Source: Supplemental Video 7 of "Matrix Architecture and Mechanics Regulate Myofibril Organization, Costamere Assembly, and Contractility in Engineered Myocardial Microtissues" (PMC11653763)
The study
The authors seed purified human iPSC-derived cardiomyocytes (about 100 per tissue) on synthetic dextran vinyl sulfone fibre matrices, each suspended between two flexible PDMS posts. They vary fibre alignment, matrix stiffness and post stiffness separately, and test how each affects tissue structure and function.

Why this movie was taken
It is part of the calcium-handling comparison between posts of different stiffness. Tissues were loaded with Cal520-AM, a calcium-sensitive dye (shown in grey, brighter when calcium rises), and imaged by epifluorescence at 37 °C. Two panels, one tissue each: left, soft posts (0.41 N/m); right, stiff posts (1.2 N/m). Both have aligned fibres and a soft matrix (0.68 kPa), as labelled. No drug or electrical pacing is mentioned for this movie. The methods give 65 frames per second; no clock is printed, and the playback timing and culture day of this file are not stated. Scale bar 100 µm.

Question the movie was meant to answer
How does the calcium signal in each tissue behave over time, and does it differ between the two post stiffnesses?

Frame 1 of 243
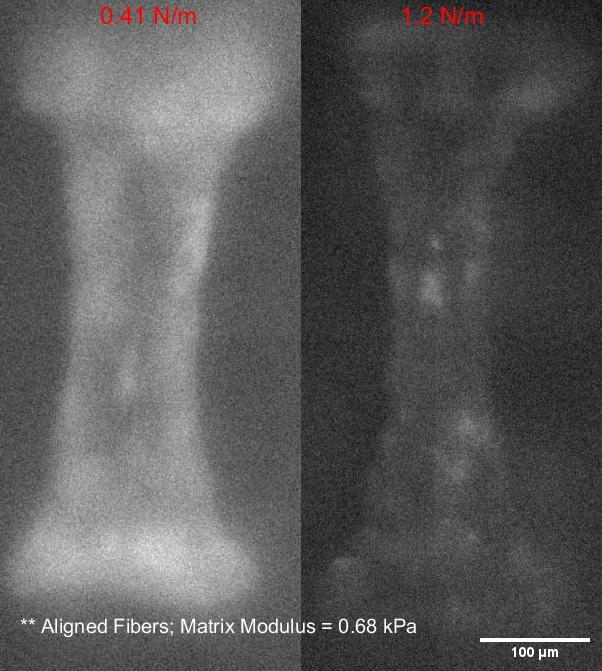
Each tissue is a strip of about 100 human iPSC-derived cardiomyocytes on aligned fibres, pulling between two flexible posts. In cardiomyocytes generally, an action potential opens L-type calcium channels, the entering calcium triggers further release from the sarcoplasmic reticulum through ryanodine receptors, and the rise activates the myofilaments. SERCA and the sodium-calcium exchanger then clear it. Gap junctions pass excitation between cells, so a well-coupled tissue should flash almost as one. With no pacing mentioned, any beats are probably spontaneous. The experiment asks whether the load the cells pull against, about threefold higher with the stiff posts, alters this cycle.

The soft-post tissue shows Cal520 signal along its whole length, strongest where cells gather at the post ends and along the strip edges, so it may be caught during a calcium transient or simply have a high resting signal. The stiff-post tissue is dim, as expected between beats, except for a few bright cells or clusters mid-strip and toward the lower end, which may hold raised calcium, extra dye, or be dying. Cal520 is a single-wavelength dye, so loading and tissue thickness also set brightness; only changes over time within each tissue will separate these readings.

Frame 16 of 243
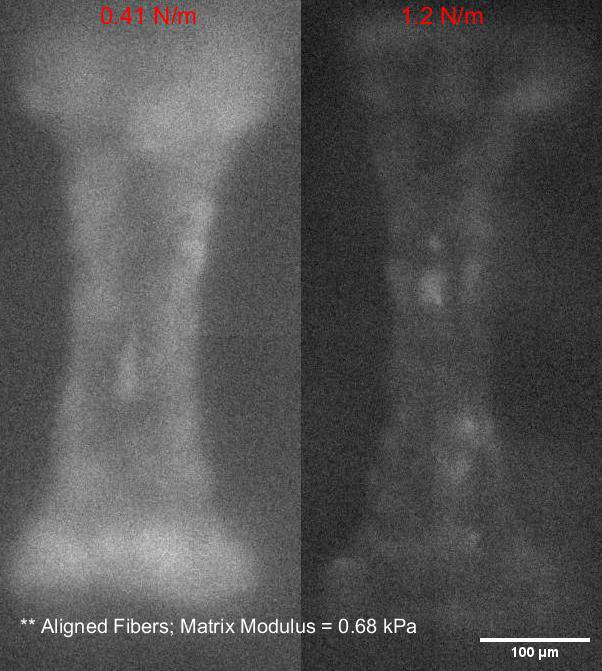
The soft-post tissue is late in a calcium transient that began before the movie. Its Cal520 signal stays almost level until about frame 10, then drops along the whole strip and at both post ends, about a tenth below its starting brightness by frame 16, with no front travelling from one end to the other. That favours the first of the two readings in the opening note, since a merely high resting signal should have stayed steady. The shared decline suggests that the cells were excited nearly together and now clear calcium, probably through SERCA back into the sarcoplasmic reticulum and through the sodium-calcium exchanger. Over the first dozen frames the two post ends also draw about 2 µm each toward mid-strip, so the myofilaments are still shortening the tissue while calcium is high. Bleaching could also dim the dye, so a later rebound is the real test.

One elongated cell or cluster mid-strip fades less than its neighbours and stands out more, perhaps because it holds calcium or extra dye.

The stiff-post tissue shows no tissue-wide rise, consistent with rest between beats. Its bright clusters persist without flashing, so they look more like steady dye or raised resting calcium than active beating.

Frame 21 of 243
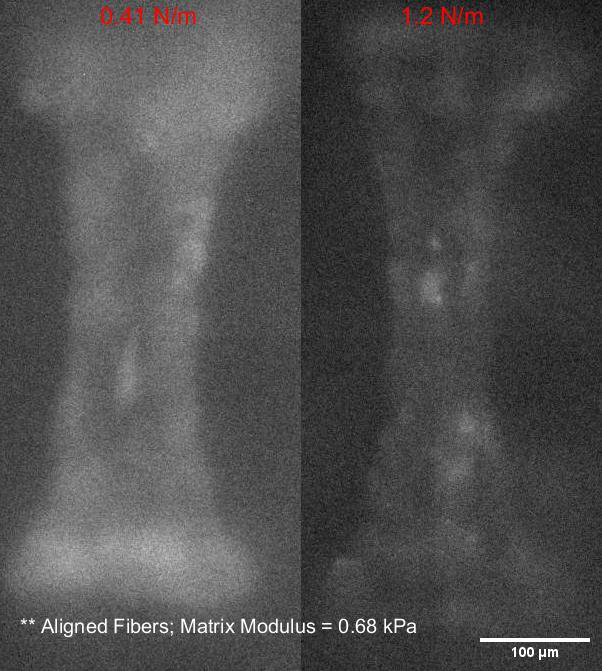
The soft-post tissue is in the fastest part of its calcium clearance. Its Cal520 signal drops another tenth or so in five frames, along the strip and at both post ends, with no new upstroke and no region clearly leading. This fits SERCA and the sodium-calcium exchanger working in parallel across cells that were excited nearly together. If every camera frame is kept, this interval is about 80 ms, and a decay over several hundred milliseconds would be ordinary for iPSC-derived cardiomyocytes. The post ends begin to move apart again, as expected when falling calcium lets the myofilaments relax and the bent posts spring back. Bleaching looks less likely because the stiff-post tissue does not fade comparably, though illumination may differ between recordings.

As the shared signal drops, the elongated mid-strip cell stands out more and probably holds a steady component, such as trapped dye or raised resting calcium. The bright cluster along one edge instead dims in proportion to its neighbours, so those cells appear to share the beat.

The stiff-post tissue shows no transient; its bright clusters hold steady, consistent with continued rest. Without a beat, it cannot yet be compared with its partner.

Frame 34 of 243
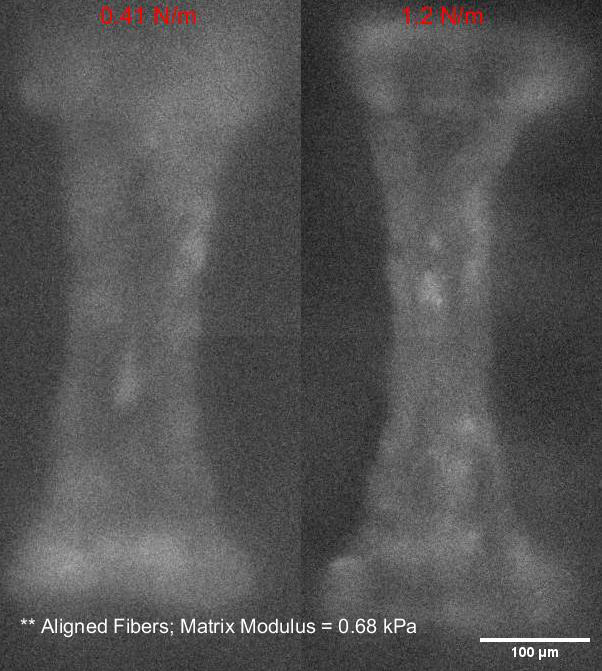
The stiff-post tissue has now fired. After resting through most of the interval, its cells raise calcium together between frames 32 and 34, with Cal520 brightening along the strip and at both post ends. If every camera frame is kept, that is about 30 ms, typical of an upstroke driven by L-type calcium entry and ryanodine receptor release. No front is resolved; coupled iPSC-derived cardiomyocytes usually conduct fast enough to cross half a millimetre within a frame or so, so the shared rise suggests working gap junctions but cannot locate the pacemaker. The strip has barely moved, perhaps because force lags calcium.

The mid-strip cluster brightens by nearly as much as its neighbours and keeps about the same excess over them, while the lower clusters gain less than theirs. A steady excess on top of the shared rise fits trapped dye or raised resting calcium, partly overlaid by the glow of beating cells.

The soft-post tissue is still slowly clearing calcium, without a new upstroke, and its post ends have returned outward as it relaxes. The two tissues beat independently, so the offset between them says nothing about post stiffness; the stiff-post decay will allow the comparison.

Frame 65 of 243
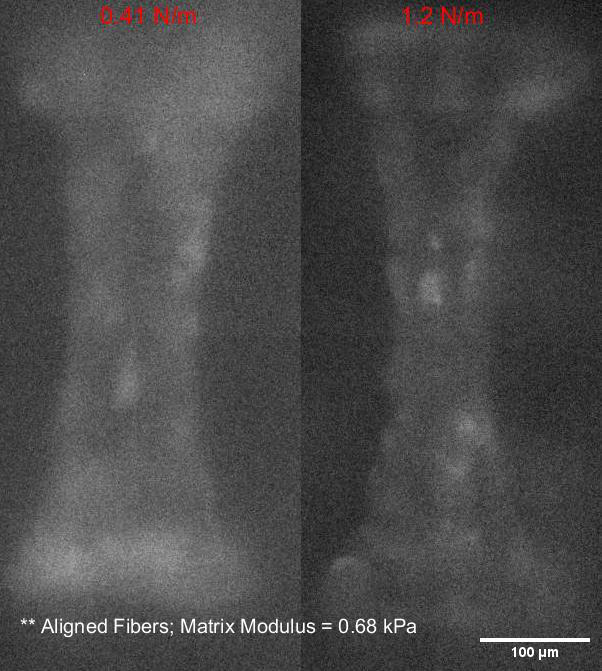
The stiff-post tissue has completed most of one calcium transient. Its Cal520 signal crests at about frames 36 to 38, sags gently to about frame 52, then falls steeply and is close to its earlier resting level by frame 65, along the strip and at both post ends. If every camera frame is kept, upstroke to near-rest takes roughly half a second: a fast rise, a shoulder of about a quarter second when release and entry probably nearly match removal, then clearance probably dominated by SERCA with help from the sodium-calcium exchanger. Bleaching cannot produce this rise and fall. The bright clusters stand out again as their neighbours dim, so most of their signal is steady.

The tissue also contracts. Its two post ends move about 2 µm each toward mid-strip, barely shifting during the calcium upstroke, reaching their closest near frame 51, about 0.3 s after onset, and then parting again. Shortening therefore lags calcium, as expected when calcium-activated myofilaments build force against the posts.

The soft-post tissue changes little and has nearly levelled off, suggesting it is approaching diastole without firing again. Its upstroke was not recorded, so a full soft-post transient is needed for comparison.

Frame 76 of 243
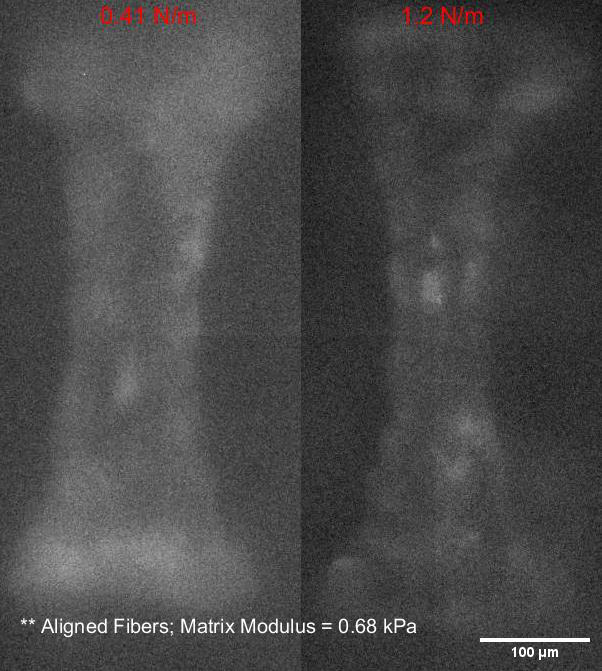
Both tissues are now in or very near diastole. The stiff-post tissue finishes the tail of its transient: Cal520 signal along its flanks and at the post ends slips slightly lower, then is hard to tell from frame-to-frame noise. Such a slow tail is expected as SERCA and the sodium-calcium exchanger work on a shrinking calcium load, and a high-affinity dye like Cal520 can stretch it by releasing calcium slowly. The bright mid-strip and lower clusters hold steady, again pointing to a constant component rather than beating.

The soft-post tissue stays essentially level and has not fired. If every camera frame is kept, it has gone over a second without an upstroke, an unremarkable pause for spontaneously beating iPSC-derived cardiomyocytes. Its pacemaker cells may be slowly depolarising meanwhile, but a calcium dye would not show that. Its resting signal remains brighter than its partner's, which could simply reflect loading, thickness or out-of-focus haze rather than higher diastolic calcium.

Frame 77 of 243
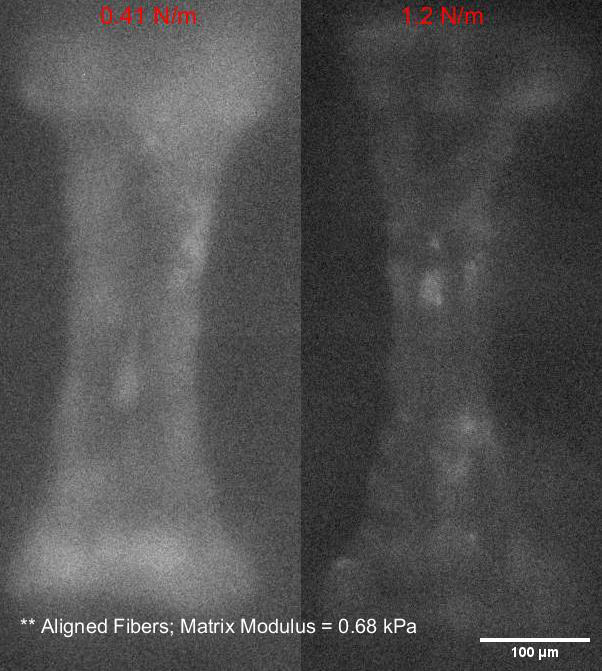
The soft-post tissue appears to have started a new beat. Within this single frame step, Cal520 rises along both flanks of the strip and at both post ends, with no region clearly leading. If every camera frame is kept, that step is about 15 ms, which fits the early upstroke, when L-type calcium entry triggers ryanodine receptor release almost together in well-coupled cells. Only the soft-post tissue brightens while its partner stays level, so the rise is probably real; further frames must confirm it. If it holds, this is the rebound that bleaching alone could not produce, and it supports reading the earlier fade as calcium clearance.

The elongated mid-strip cell gains less than its neighbours, again suggesting a largely steady signal. The strip has not visibly shortened, as expected this early because force follows calcium.

The stiff-post tissue stays in diastole, as the two tissues beat independently.

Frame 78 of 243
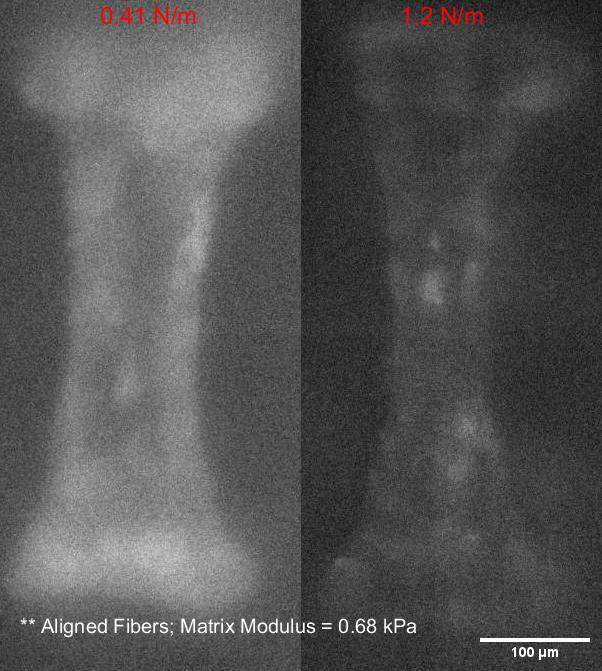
The soft-post tissue is firing: Cal520 climbs for a second consecutive frame along both flanks and at both post ends, while the stiff-post tissue stays in diastole. This continued, one-sided rise confirms the beat suspected in the last note and rules out bleaching as the sole cause of the earlier fade. Calcium release through ryanodine receptors is probably still outpacing removal by SERCA and the sodium-calcium exchanger. If every camera frame is kept, the upstroke has now run for about 30 ms, similar to that of the stiff-post tissue, but its peak has not been reached, so the rise times cannot yet be compared.

Both post ends brighten within the same frame, so any conduction delay between them is too short to resolve here. The elongated mid-strip cell stands out less as its neighbours fill with calcium, consistent with a mostly steady signal. The strip shows no clear shortening yet, as expected if force lags calcium.

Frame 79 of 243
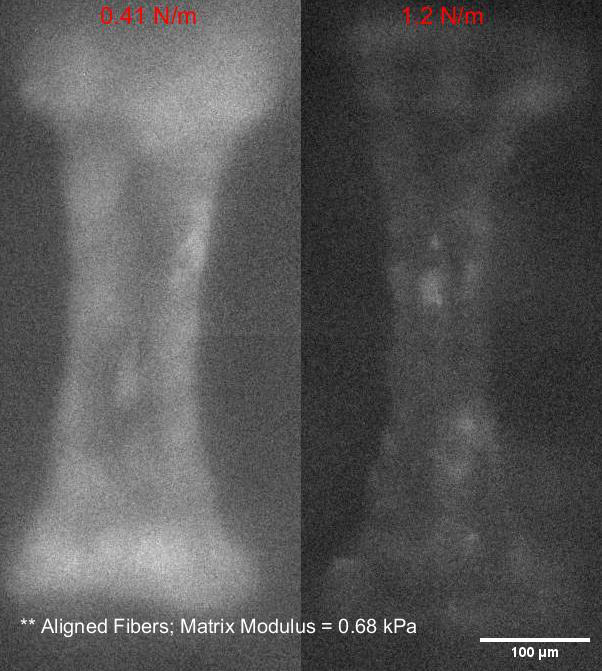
The soft-post tissue is still in the rising phase of its beat. Cal520 brightens modestly again along both flanks and at both post ends, a third consecutive step in the same direction, so release through ryanodine receptors probably still exceeds removal by SERCA and the sodium-calcium exchanger. If every camera frame is kept, the upstroke has lasted about 45 ms. The peak is not yet evident; the stiff-post tissue took roughly five or more frames to reach its own, so nothing so far separates the two rise times.

The post ends and strip continue to rise together, which fits cells excited almost at once through gap junctions. The elongated mid-strip cell and the lower post end keep their positions, so shortening is not detectable even against soft posts, perhaps because myofilament force is only beginning to build.

The stiff-post tissue remains in diastole, with its bright clusters steady.

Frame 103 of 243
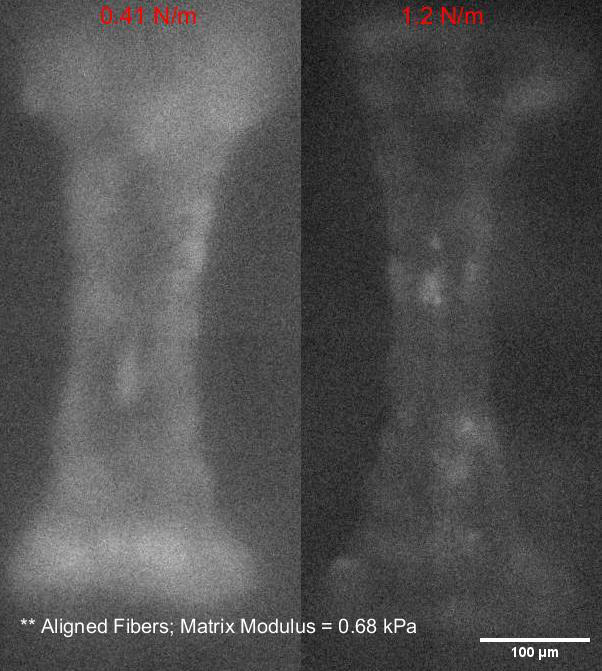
The soft-post tissue has passed the peak of its beat and is now clearing calcium. Cal520 keeps creeping up after frame 79 to a broad crest at about frames 84 to 92, then falls steeply from about frame 98 along both flanks and at both post ends. SERCA and the sodium-calcium exchanger have probably overtaken ryanodine receptor release and entry. If every camera frame is kept, the crest comes roughly 0.15 to 0.2 s after onset, later and rounder than in the stiff-post tissue, whose signal crested within about 0.1 s and then sagged. The decay is incomplete, leaving clearance uncompared.

The tissue contracts clearly. Its two post ends stay put through the upstroke, then each moves about 4 µm toward mid-strip by frames 96 to 98, roughly twice the stiff-post excursion, and by frame 103 they are parting again. This lag behind calcium fits myofilament force bending soft posts, and the larger stroke fits the lighter load. The elongated mid-strip cell is carried along and stands out again as its neighbours dim, as a mostly steady signal would.

The stiff-post tissue stays in diastole until about frame 103, where a faint rise may be the start of its next beat.

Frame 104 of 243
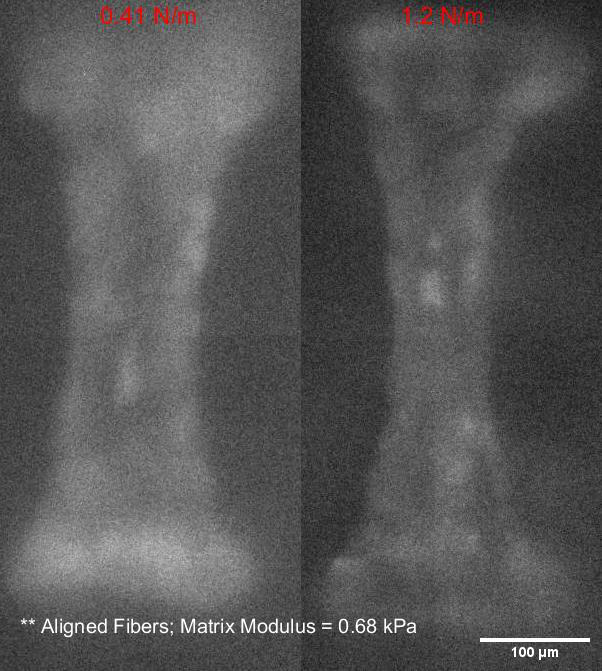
The stiff-post tissue has started its second recorded beat. Within one frame step, Cal520 rises along the strip, on both flanks and at both post ends, with no region visibly leading, so L-type calcium entry and ryanodine receptor release are probably again occurring nearly together in coupled cells. The lower clusters gain less than their surroundings and blend into them, while the mid-strip cluster keeps about the same excess over its neighbours; both fit a mostly steady signal. The strip outline stays put, as expected if force lags calcium.

This gives the first full cycle: about 71 frames since the previous upstroke, or roughly 1.1 s (about 55 beats per minute) if every camera frame is kept. The soft-post tissue took longer between upstrokes, at least 76 frames, but one interval per tissue cannot tie spontaneous rate to post stiffness.

The soft-post tissue dims slightly further, still probably clearing calcium. Its decay, unaffected by its neighbour's firing, confirms their independent timing.

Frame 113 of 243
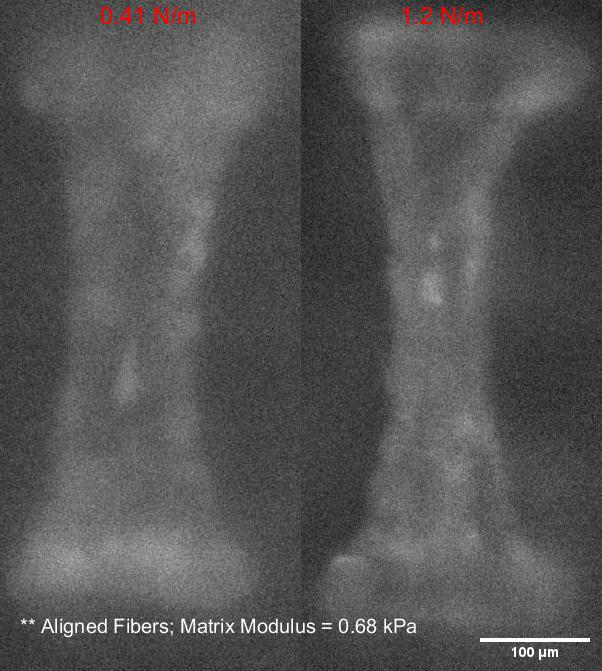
The stiff-post tissue completes its second upstroke and passes its calcium peak. Cal520 climbs along both flanks and at both post ends until about frame 107 to 109, then sags very slightly through frame 113, as removal by SERCA and the sodium-calcium exchanger begins to edge ahead of release through ryanodine receptors. If every camera frame is kept, this takes about 50 to 80 ms, much like its first beat, so its rise looks repeatable. Its post ends have begun to move toward mid-strip, by about a micrometre each, so shortening again follows calcium.

The soft-post tissue keeps clearing calcium, dimming along the strip and at both post ends, and its post ends move most of the way back outward as it relaxes. About 36 frames (roughly 0.55 s) after its upstroke, a little over a tenth of its rise remains; at the same age in its first beat, the stiff-post tissue had slightly under a tenth left. Clearance with soft posts therefore looks only slightly behind. The elongated mid-strip cell grows more distinct, mostly because its neighbours fade, and is carried back with the relaxing strip.

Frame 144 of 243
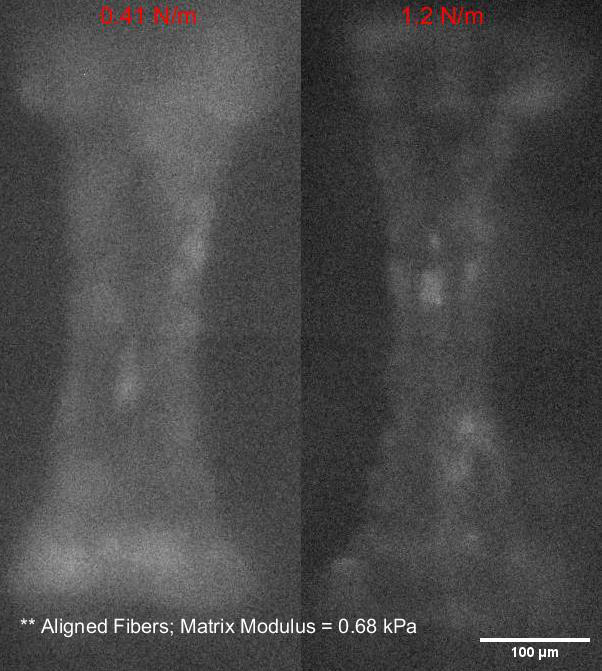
The stiff-post tissue clears the calcium of its second beat and returns to diastole. Its Cal520 signal stays high to about frame 118, slips by 123, falls most clearly between 123 and 134, then flattens toward rest by 139 to 144. Both post ends and the strip decline together, as expected if SERCA and the sodium-calcium exchanger act in parallel across cells excited nearly at once. If every camera frame is kept, upstroke to near-rest again takes roughly half a second, so this tissue's transient looks repeatable. The post ends come closest at about frames 121 to 124, each about 2 µm inward, just as calcium begins its steep fall, and are back by about frame 138, so relaxation follows clearance. The bright clusters re-emerge unchanged, fitting a steady component.

The soft-post tissue drifts slightly lower to its resting level and has not fired again, about 67 frames (1 s) after its upstroke. This is only the shallow tail of its transient, a stage the stiff-post tissue also passes through, so it adds little evidence for slower clearance. Its post ends and elongated mid-strip cell hold their resting positions.

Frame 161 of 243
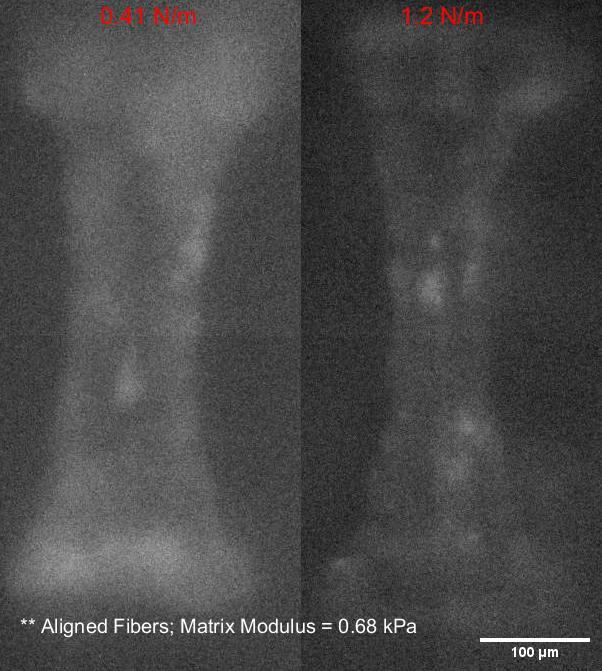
Both tissues rest in diastole through this interval. Cal520 signal along the strips and at the post ends stays level within frame-to-frame noise, and no cell or region flashes alone. Calcium leak and entry are therefore probably balanced by SERCA and the sodium-calcium exchanger. The lack of isolated flashes fits cells that wait for a shared trigger, although local sparks or small waves would be hard to see through this haze.

The soft-post tissue has levelled off, so its slow decay has essentially ended. It has gone 84 frames since its upstroke (about 1.3 s if every camera frame is kept), longer than the stiff-post tissue's one measured cycle of 71 frames. Its spontaneous rate therefore looks lower, but one tissue per condition cannot assign that to post stiffness.

The stiff-post tissue is 57 frames past its second upstroke; if its rhythm is regular, it should fire again near frame 175. Its bright clusters stay steady.

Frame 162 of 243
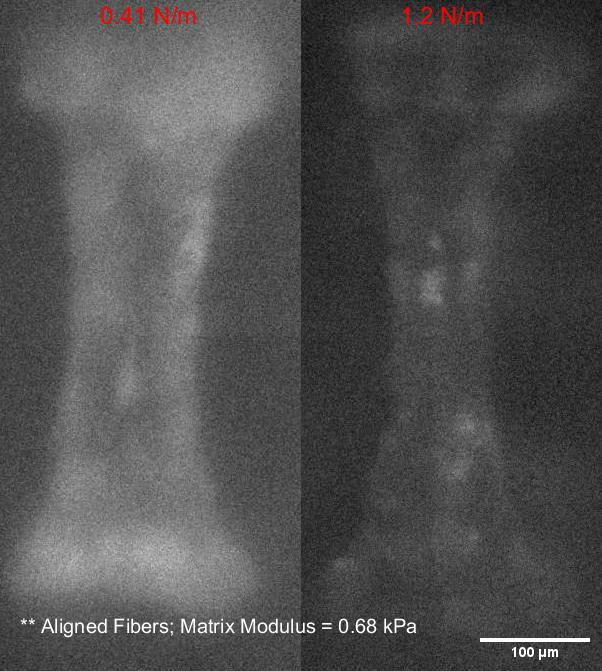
The soft-post tissue appears to start its second recorded beat. Within one frame step, Cal520 rises along both flanks and at both post ends, with no end visibly leading, so L-type calcium entry and ryanodine receptor release are probably beginning almost together across coupled cells. The stiff-post tissue does not brighten, so the rise is probably real. The elongated mid-strip cell gains less than its neighbours, and shortening is not evident this early.

If confirmed, this gives the soft-post tissue its first full cycle: 85 frames, about 1.3 s or 46 beats per minute if every camera frame is kept, against 71 frames in the stiff-post tissue. A regular rhythm would put its unseen earlier upstroke about nine frames before the movie began, matching the high signal in frame 1. One cycle per tissue still cannot link rate to post stiffness.

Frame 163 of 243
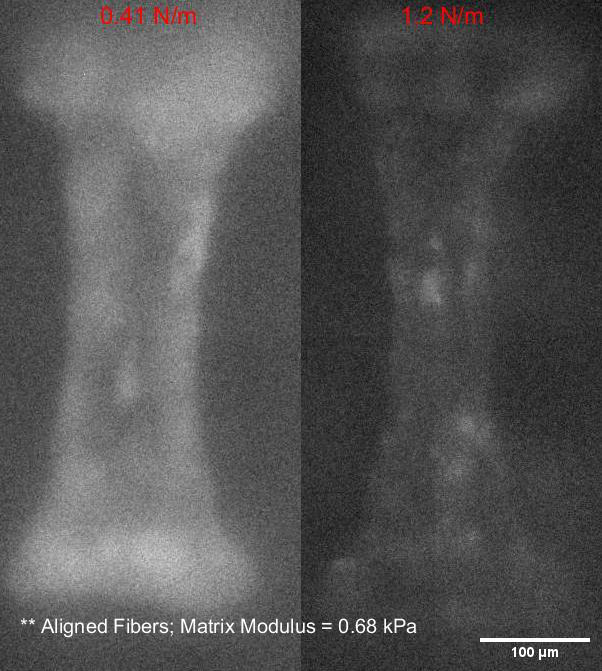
The soft-post tissue is firing its second recorded beat. Cal520 rises for a second consecutive frame along both flanks and at both post ends, while the stiff-post tissue stays in diastole, so the onset suspected at frame 162 is confirmed and the cycle of about 85 frames stands. Ryanodine receptor release, triggered by L-type calcium entry, is probably outpacing removal by SERCA and the sodium-calcium exchanger. If every camera frame is kept, the upstroke is about 30 ms old and is following the course of this tissue's previous beat.

Neither post end leads, which fits excitation spreading through gap junctions faster than one frame can resolve. The elongated mid-strip cell stands out slightly less as its neighbours fill with calcium, again suggesting that much of its signal is steady. It keeps its position, and the strip shows no clear shortening, as expected if force lags calcium.

